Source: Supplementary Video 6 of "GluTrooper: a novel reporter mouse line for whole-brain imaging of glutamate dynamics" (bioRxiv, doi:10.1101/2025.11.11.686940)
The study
The authors made a ROSA26 knock-in mouse with Cre-dependent expression of the glutamate sensor iGluSnFR3, crossed it with Emx1-Cre mice so that cortical excitatory neurons carry the sensor, and tested it in slices and in living mice.

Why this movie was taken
It belongs to the experiments on cortical spreading depolarization (CSD). Both hemispheres of a lightly anaesthetised mouse (medetomidine, isoflurane) are filmed by widefield imaging through a window on the intact skull. To trigger a CSD, 1 M KCl was applied for 10 s through a small hole over the left occipital cortex. The text links the movie to the iGluSnFR3 signal, which reports extracellular glutamate (brighter when it rises) and is normalised to each pixel's mean over the recording (ΔF/F). Blood oxygenation was recorded too; the frames carry no channel label. One grey-scale panel, without clock, scale bar or orientation label. Recordings lasted 12 min, including a 2 min baseline; how much the movie covers, and its playback speed, are not stated.

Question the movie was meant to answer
Does the glutamate signal change in each hemisphere around KCl application, and if so where and when?

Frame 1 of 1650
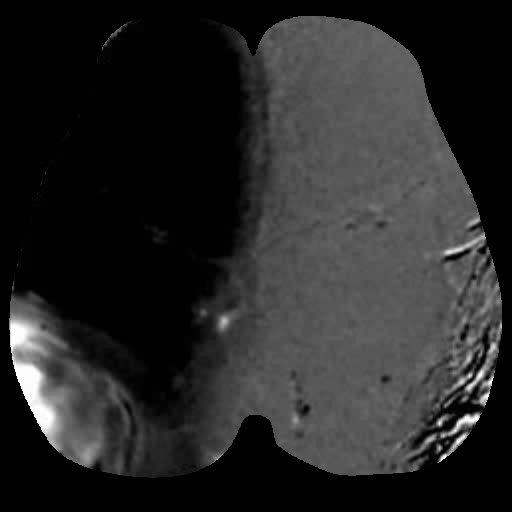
The system is the mouse dorsal cortex, with both hemispheres seen through the skull. Emx1-lineage excitatory neurons carry iGluSnFR3 on their surface, so the signal, assuming this is the glutamate channel, reports glutamate outside the cells. Normally, synapses release glutamate briefly and transporters, mostly on astrocytes, clear it within milliseconds, using the sodium and potassium gradients. Concentrated KCl over the left occipital cortex should depolarise neurons locally. In other work, once enough tissue depolarises, potassium and glutamate released by cells recruit their neighbours, and a CSD creeps through grey matter at a few millimetres per minute, usually staying in one hemisphere.

The hemispheres already differ. The right cortex sits evenly near its recording mean, whereas almost all of the left cortex lies far below its own, with the boundary along the midline. Because each pixel is scaled to its whole-recording mean, this need not mean that glutamate is depleted: if this is baseline, the left cortex probably has ordinary glutamate now and a large or lasting rise later. A post-CSD fall, or blood absorbing light, could also darken it. The posterolateral left cortex, near the presumed KCl site, is the bright exception, but fluid or the hole's edge could contribute. One frame shows no wave.

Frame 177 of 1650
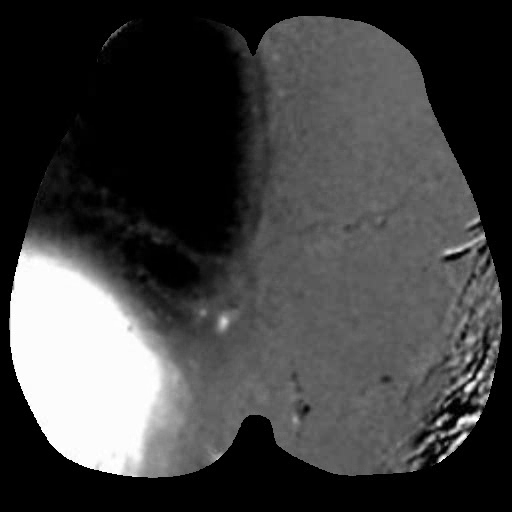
The occipital and lateral left cortex has entered a growing glutamate-high state, if this is the glutamate channel. The iGluSnFR3 signal climbs first along the anterolateral side of the posterior patch, then a smooth front moves forward and toward the midline, stopping short of it. The patchy tissue inside fills in last, so fixed fluid or the hole's edge cannot explain the growth, though either may have shaped that early texture.

A contiguous, slowly moving edge fits CSD: potassium and glutamate from depolarised cells probably depolarise their neighbours, while collapsed ion gradients slow glutamate uptake by astrocytes. No tissue behind the front visibly dims, so the rise lasts, although saturation hides its peak.

Cortex ahead of the front lightens faintly, but frontal cortex stays far below its mean. A recovery from an earlier hemisphere-wide drop, spreading from where it began, or a blood-volume change could look similar. The right hemisphere holds steady, as expected if the midline confines the event.

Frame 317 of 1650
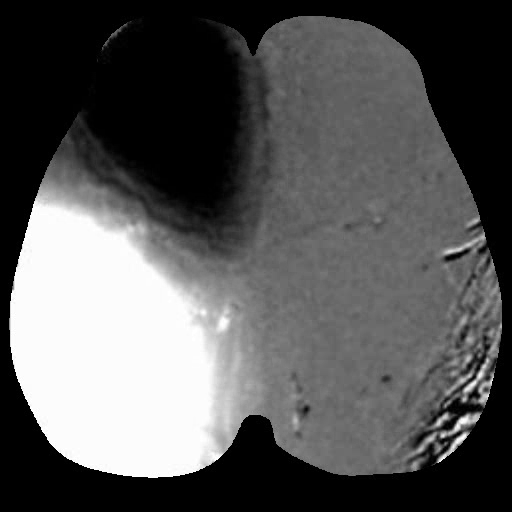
The glutamate-high state keeps recruiting left cortex as one connected territory, now about half of the hemisphere. The front sweeps the occipital cortex toward the midline and moves through the lateral part into more anterior cortex at a nearly constant pace, roughly a tenth of the hemisphere's length per hundred frames. A steady, continuous advance is what neighbour-to-neighbour recruitment in CSD should give, because each newly depolarised patch renews the stimulus, whereas KCl diffusing from the hole should slow down.

Cells are affected in two stages: parietal cortex that had been far below its mean, including an oval patch that lagged behind its surroundings, first rises gradually to near or above it, and the saturated front follows. Potassium diffusing ahead, weakening uptake and exciting terminals, is a plausible cause, but light scattered through skull from bright tissue would add a similar halo. Wavy lines within the halo stay in place while the front approaches, so they are probably vessels or a skull suture and do not show a blood response.

Nothing behind the front dims, so clearance has not visibly caught up, though clipping could hide a partial decline. Frontal cortex remains far below its mean, and the right hemisphere stays nearly flat, so the spread is still one-sided.

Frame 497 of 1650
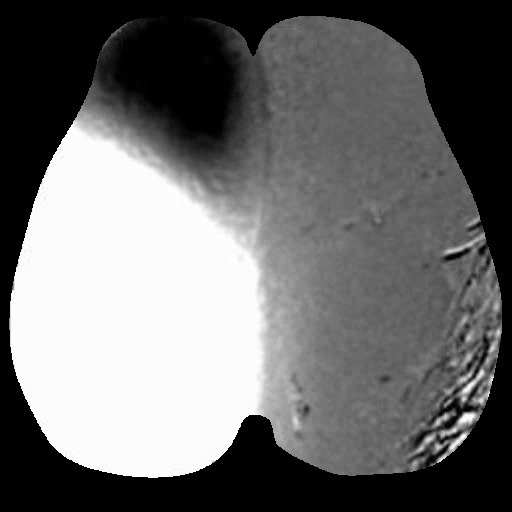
The glutamate-high state has now taken over left occipital and parietal cortex out to the midline and is moving into frontal cortex. Its posterior edge reaches the midline, then stops there as a sharp border, while the lateral part keeps leading along a straighter, oblique front. A CSD needs continuous grey matter, so the fissure between the hemispheres probably blocks it, although medial cortex below the surface is out of view; in rats, too, a unilateral CSD does not invade the opposite cortex (PMC11675007). The right cortex beside the midline brightens, by now a good third of the way to saturation beside parietal cortex, but as a smooth fade that weakens laterally and has no front; scattered light explains this more simply than glutamate release.

Spread this far from the hole favours relay between cells over diffusion of the applied KCl. Tissue ahead still lightens before saturating, and none behind dims, though clipping may hide early clearance.

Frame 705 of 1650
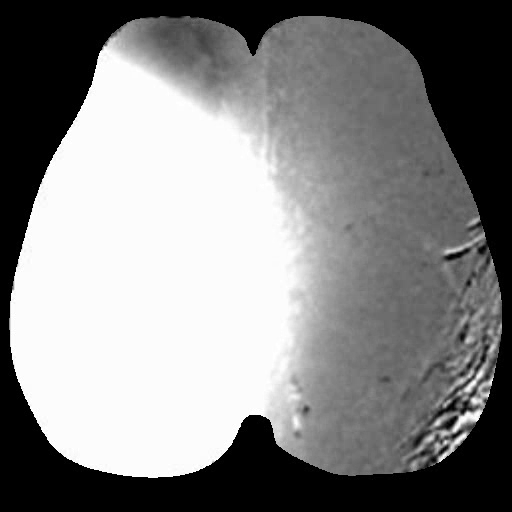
The left cortex continues recruiting its frontal areas, and only a wedge at the frontal pole remains outside the saturated territory. The oblique front keeps its shape as its lateral end nears the pole and its medial end follows along the midline, as expected if each patch of depolarising tissue triggers the next. The wedge itself climbs from far below its mean to around or slightly above it before the front arrives. This early rise starts nearest the front and reaches the pole later, about as fast as the front itself, so it is a foot travelling with the wave rather than frontal cortex recovering all at once. The foot reaches about a tenth of the hemisphere's length ahead, which is probably far for potassium diffusion alone; scattered light from saturated tissue, or terminals excited before full depolarisation, fit better.

The midline is no longer a sharp limit: iGluSnFR3 signal in a medial strip of right cortex now saturates, mostly beside left parietal cortex. It fades laterally without a distinct front, and even lateral right cortex has risen a little. Light from a still-brightening left cortex remains likelier than CSD crossing, though local glutamate or blood changes are possible. Nothing behind the front visibly dims.

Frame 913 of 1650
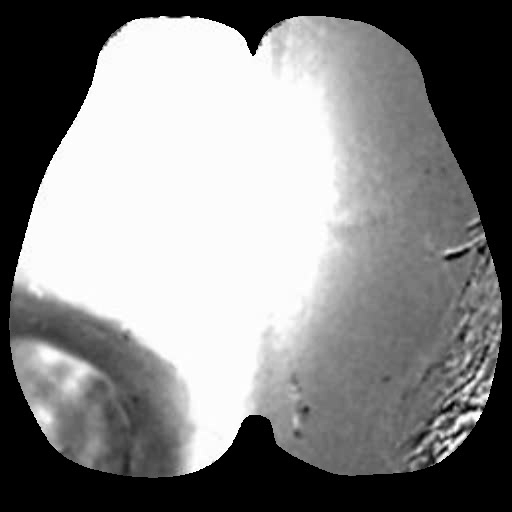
The left cortex completes its recruitment at the frontal pole, while the tissue recruited first begins to recover. The iGluSnFR3 signal falls first at the lateral edge, then along an arc bordering the original posterolateral patch, and this low zone deepens and spreads further toward the midline than forward. Recovery following recruitment order fits CSD: sodium-potassium pumps probably restore ion gradients, letting astrocytes clear glutamate again. The fall below the mean need not mean depletion, since that mean includes the long rise; greater light absorption by blood could add to it.

The patch dims too but stays brighter and uneven, with its early texture returning. It may have been active already when the movie began, or KCl, fluid or the hole's edge may keep it different.

In the right cortex, the bright medial strip widens and extends frontally while its occipital end fades. It still lacks its own sharp front, and this shift roughly parallels the left side, favouring scattered light over CSD crossing.

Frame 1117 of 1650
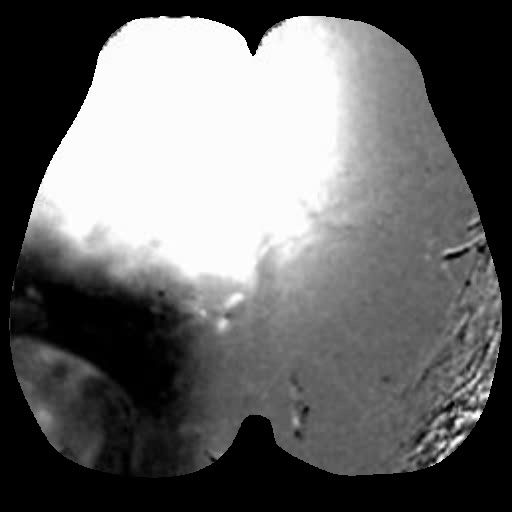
The left cortex is now recovering from back to front, in the order it was recruited, while its frontal areas still hold the glutamate-high state. The medial occipital strip leaves saturation first, then the recovery edge moves forward through parietal cortex and blurs, so neighbouring tissue is probably at graded stages of pumping out sodium and clearing glutamate; in mouse astrocytes a sodium-potassium pump is closely coupled to glutamate uptake (PMC4967947). Lateral tissue falls to the bottom of the display range. Since left cortex began far below its mean, this could be a return toward the starting level; a true undershoot, or blood absorbing more light, cannot be excluded. Medial occipital cortex stays nearer its mean and still above its opening level, so its recovery is incomplete.

The posterolateral patch dims but keeps its sharp border, so local KCl, fluid or the hole's edge probably still sets it apart.

In the right cortex, the medial bright strip fades posteriorly and saturates to the frontal pole, roughly tracking the left side. Lateral right cortex is not flat: it shows a weak, smooth rise that peaks later frontally than occipitally and shrinks with distance from the midline. A graded copy of the left wave favours scattered light, though a weak mirrored glutamate response would look similar.

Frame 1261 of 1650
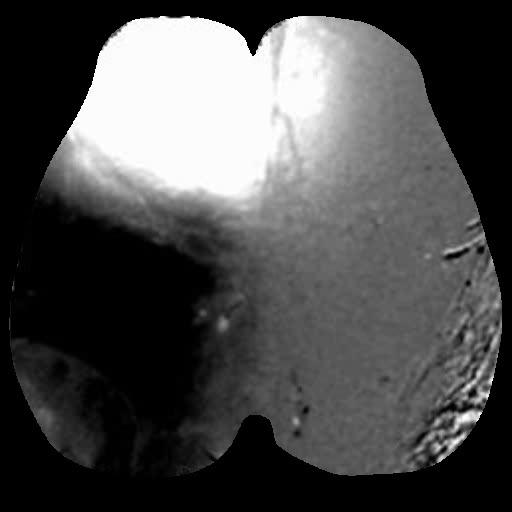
The left cortex keeps recovering in the order it was recruited: the edge of falling iGluSnFR3 signal moves through anterior parietal into frontal cortex, keeping its oblique shape, with the lateral part ahead. Clearance therefore probably restarts patch by patch, as each region's pumps rebuild the sodium and potassium gradients. Tissue behind the edge passes through a graded band to the bottom of the display range. Fixed branching streaks emerge in this band; they are probably surface vessels whose absorption changes on a different schedule from the tissue, so blood likely shapes part of this decline. The medial occipital strip and posterolateral patch keep dimming slowly, so recovery there was delayed rather than halted.

In the right cortex, the bright strip shrinks to a frontal island, separated from the left by a thin darker line. The parallel fading still suits scattered light, but a peak away from the midline fits simple scatter less well; a midline vessel could explain the gap, and a local glutamate rise remains possible.

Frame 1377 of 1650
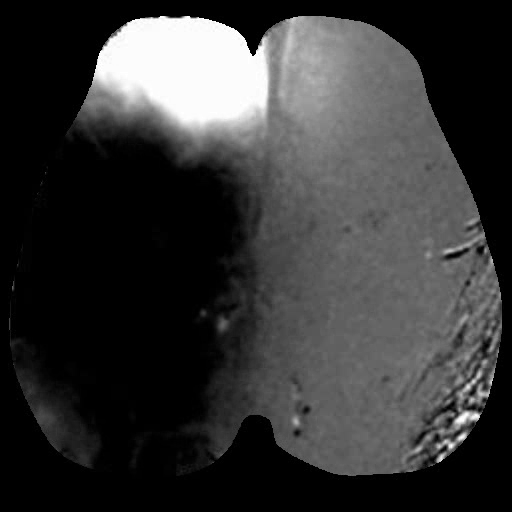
The left cortex nears the end of its recovery, with only the frontal pole, recruited last, still holding saturated iGluSnFR3 signal. The falling edge moves steadily forward but becomes uneven: lateral frontal cortex drops first by a wide margin and tissue beside the midline slightly early, leaving a lagging tongue between them. Local differences in arrival time, depolarisation length, pump capacity or blood supply could cause this. The graded band narrows because its rear catches up, so these areas probably decline more abruptly, although differing pixel means could contribute.

Most parietal cortex and much of the posterolateral patch reach the display floor, and the patch's sharp border fades, so I no longer take it as evidence of a fixed local cause, though clipping could hide it. The strip of left cortex along the parietal midline stays within the display range and falls below the level it had when the movie opened. This is the first sign that the return overshoots, through lower glutamate or more light absorbed by blood.

In the right cortex, the frontal island leaves saturation and fades partway toward its mean beside a still-saturated left pole. Scatter still fits if the left source is shrinking and dimming above the clip; otherwise, local glutamate or blood changes were involved. No separate wave appears there.

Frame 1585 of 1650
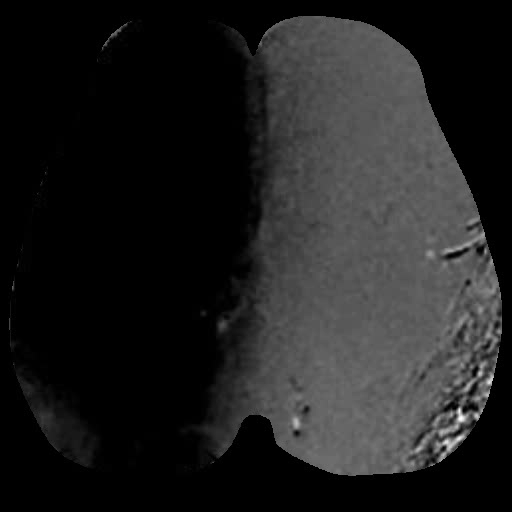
The last glutamate-high tissue, at the left frontal pole, now recovers, so the left cortex has gone through one complete back-to-front cycle. The saturated territory first shrinks toward the pole from its lateral and rear sides. Its remnant then dims largely in place and reaches the display floor, probably because no cortex lies further forward and the last cells repolarise and resume glutamate clearance at similar times.

Nearly all left cortex again lies far below its mean, as at the start. This favours my early idea that the mean was raised by a long CSD-linked rise and that the opening state was near baseline. The return is not exact, however. Along the midline, where the left signal is not clipped, it settles clearly below its opening level, and the neighbouring right cortex also ends darker than it began, less so with distance from the midline. Glutamate may be slightly lower than before, but lasting blood-related darkening would look the same, since blood can change fluorescence about as much as activity sensors do (PMC12119086). The medial occipital strip stays above the floor only because it began nearer its mean, so it is not a sign of incomplete recovery.

The right frontal island fades to its mean before the left pole has finished, which suits scatter from a shrinking source but does not prove it. Lateral right cortex is back near its opening level, and no second wave appears on either side.

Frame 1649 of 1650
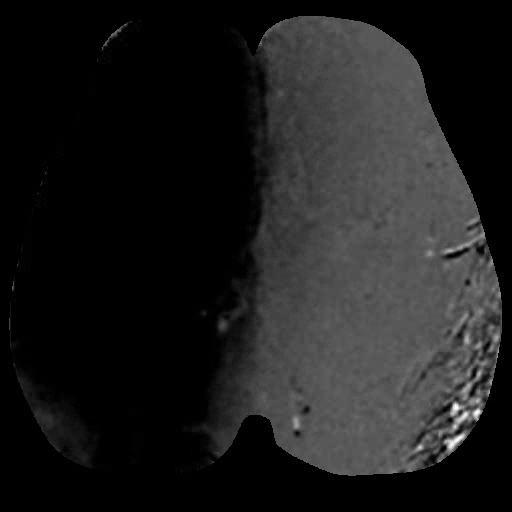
The left cortex settles into its low state: the frontal tissue beside the midline, last to recover, sinks to the display floor, below where it began, and no second front starts, even in the occipital cortex where the first was seen. Its cells have probably repolarised and regained glutamate uptake. In other work, CSD silences brain activity for several minutes (PMC4967947), but the quiet here cannot test that without another stimulus. Clipping hides the true level over most of left cortex, and along the midline the lasting darkening could be lower glutamate or more blood.

Lateral right cortex stays near its mean, with only brief, broad flickers, whereas medial right cortex remains below its opening level. Streaks at its posterolateral edge shift as paired light and dark lines, which suggests slight movement rather than glutamate release.

If this is the glutamate channel, the movie shows one long glutamate rise crossing the left cortex from back to front and recovering in roughly that order. The right side showed a transient brightening, strong medially and weak laterally, whose origin remains unsettled, without a wave of its own.

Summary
The mouse cortex keeps extracellular glutamate low through transporter uptake powered by ion gradients. In CSD, known from other work, depolarising cells release potassium and glutamate that recruit their neighbours, and uptake slows until pumps restore the gradients. If this is the glutamate channel, iGluSnFR3 shows one such cycle in left cortex. At frame 1, only the posterolateral cortex is bright. A contiguous front then spreads forward and toward the midline at a nearly constant pace (177–317), takes over occipital and parietal cortex with its lateral part leading (497), and fills the frontal pole between 705 and 913. Recovery begins posterolaterally near 750, before the pole is filled. It moves forward, leaving only the frontal pole saturated at 1377, and is nearly complete by 1585. Each left patch stays saturated for roughly 600–850 frames. At 1649 left cortex resembles its opening state, but the unclipped strip along the midline ends below it. Right cortex brightens strongly near the midline and weakly further out, then fades. Probably each patch depolarises, repolarises and resumes clearance in turn. The movie has no clock; if this wave ran near the study's 3.63 mm/min and the hemisphere in view is about 9–10 mm long, the movie would span roughly 4 min and each patch would stay high for a little under 2 min.

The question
Partly. The signal rises across left cortex from back to front (1, 177, 497, 705, 754), saturating about 93% of it at most, and falls in nearly the same order (913, 1377, 1585). In the right hemisphere a medial strip saturates (705–1117), shrinks to a frontal island (1261) and fades (1377–1585). Lateral right cortex rises only weakly, later frontally than occipitally, without a wave of its own. The study likewise reports modest contralateral changes, largest in its most frontal region, and suggests an indirect response. This pattern fits a one-sided CSD from the KCl site. KCl timing is unmarked, and the posterolateral patch is already bright at frame 1, so onset relative to KCl is unknown. The unlabelled channel, possible blood absorption and clipping leave glutamate identity and peak size unresolved; a late darkening is visible near the midline, but its cause is not.

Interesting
1. Medial right cortex brightens by over a third of the way to saturation beside left parietal cortex at 497 and saturates widely by 913. It stays raised for almost the same period as the adjacent left strip, and its brightness fades smoothly from the midline. This favours scattered light, but the separate frontal peak (1261) lies beyond a vessel-like dark line, and local or callosally driven glutamate release, or a blood change, is possible. Confidence in the cause is low. Unclipped traces, left-only sensor expression and right-side DC electrodes would test it.

2. The lateral front leads, and recovery later keeps a similar oblique shape. The geometry of the trigger site or regional differences in excitability could set this; I am confident of the pattern, not the cause. Moving the KCl site and mapping front speed would separate them.

3. Medial occipital cortex and the frontal tongue recover later than lateral tissue mainly because they were recruited later: they stay saturated for about 630 and 720 frames, against about 730 and 770 in occipital and frontal lateral tissue. The longest high state, about 820 frames, is in lateral parietal cortex. Pump capacity, uptake or blood supply might set these differences, but each pixel's scaling also shifts its threshold. Confidence is moderate for the order and low for mechanism. Unclipped, blood-corrected data with potassium or blood-flow recordings would test it.

4. Both sides of the midline end darker than they began, while lateral right cortex returns to its opening level. Lower glutamate or lasting blood absorption could explain it; confidence is moderate for the change and low for cause. The oxygenation channels of the same recording would test it.

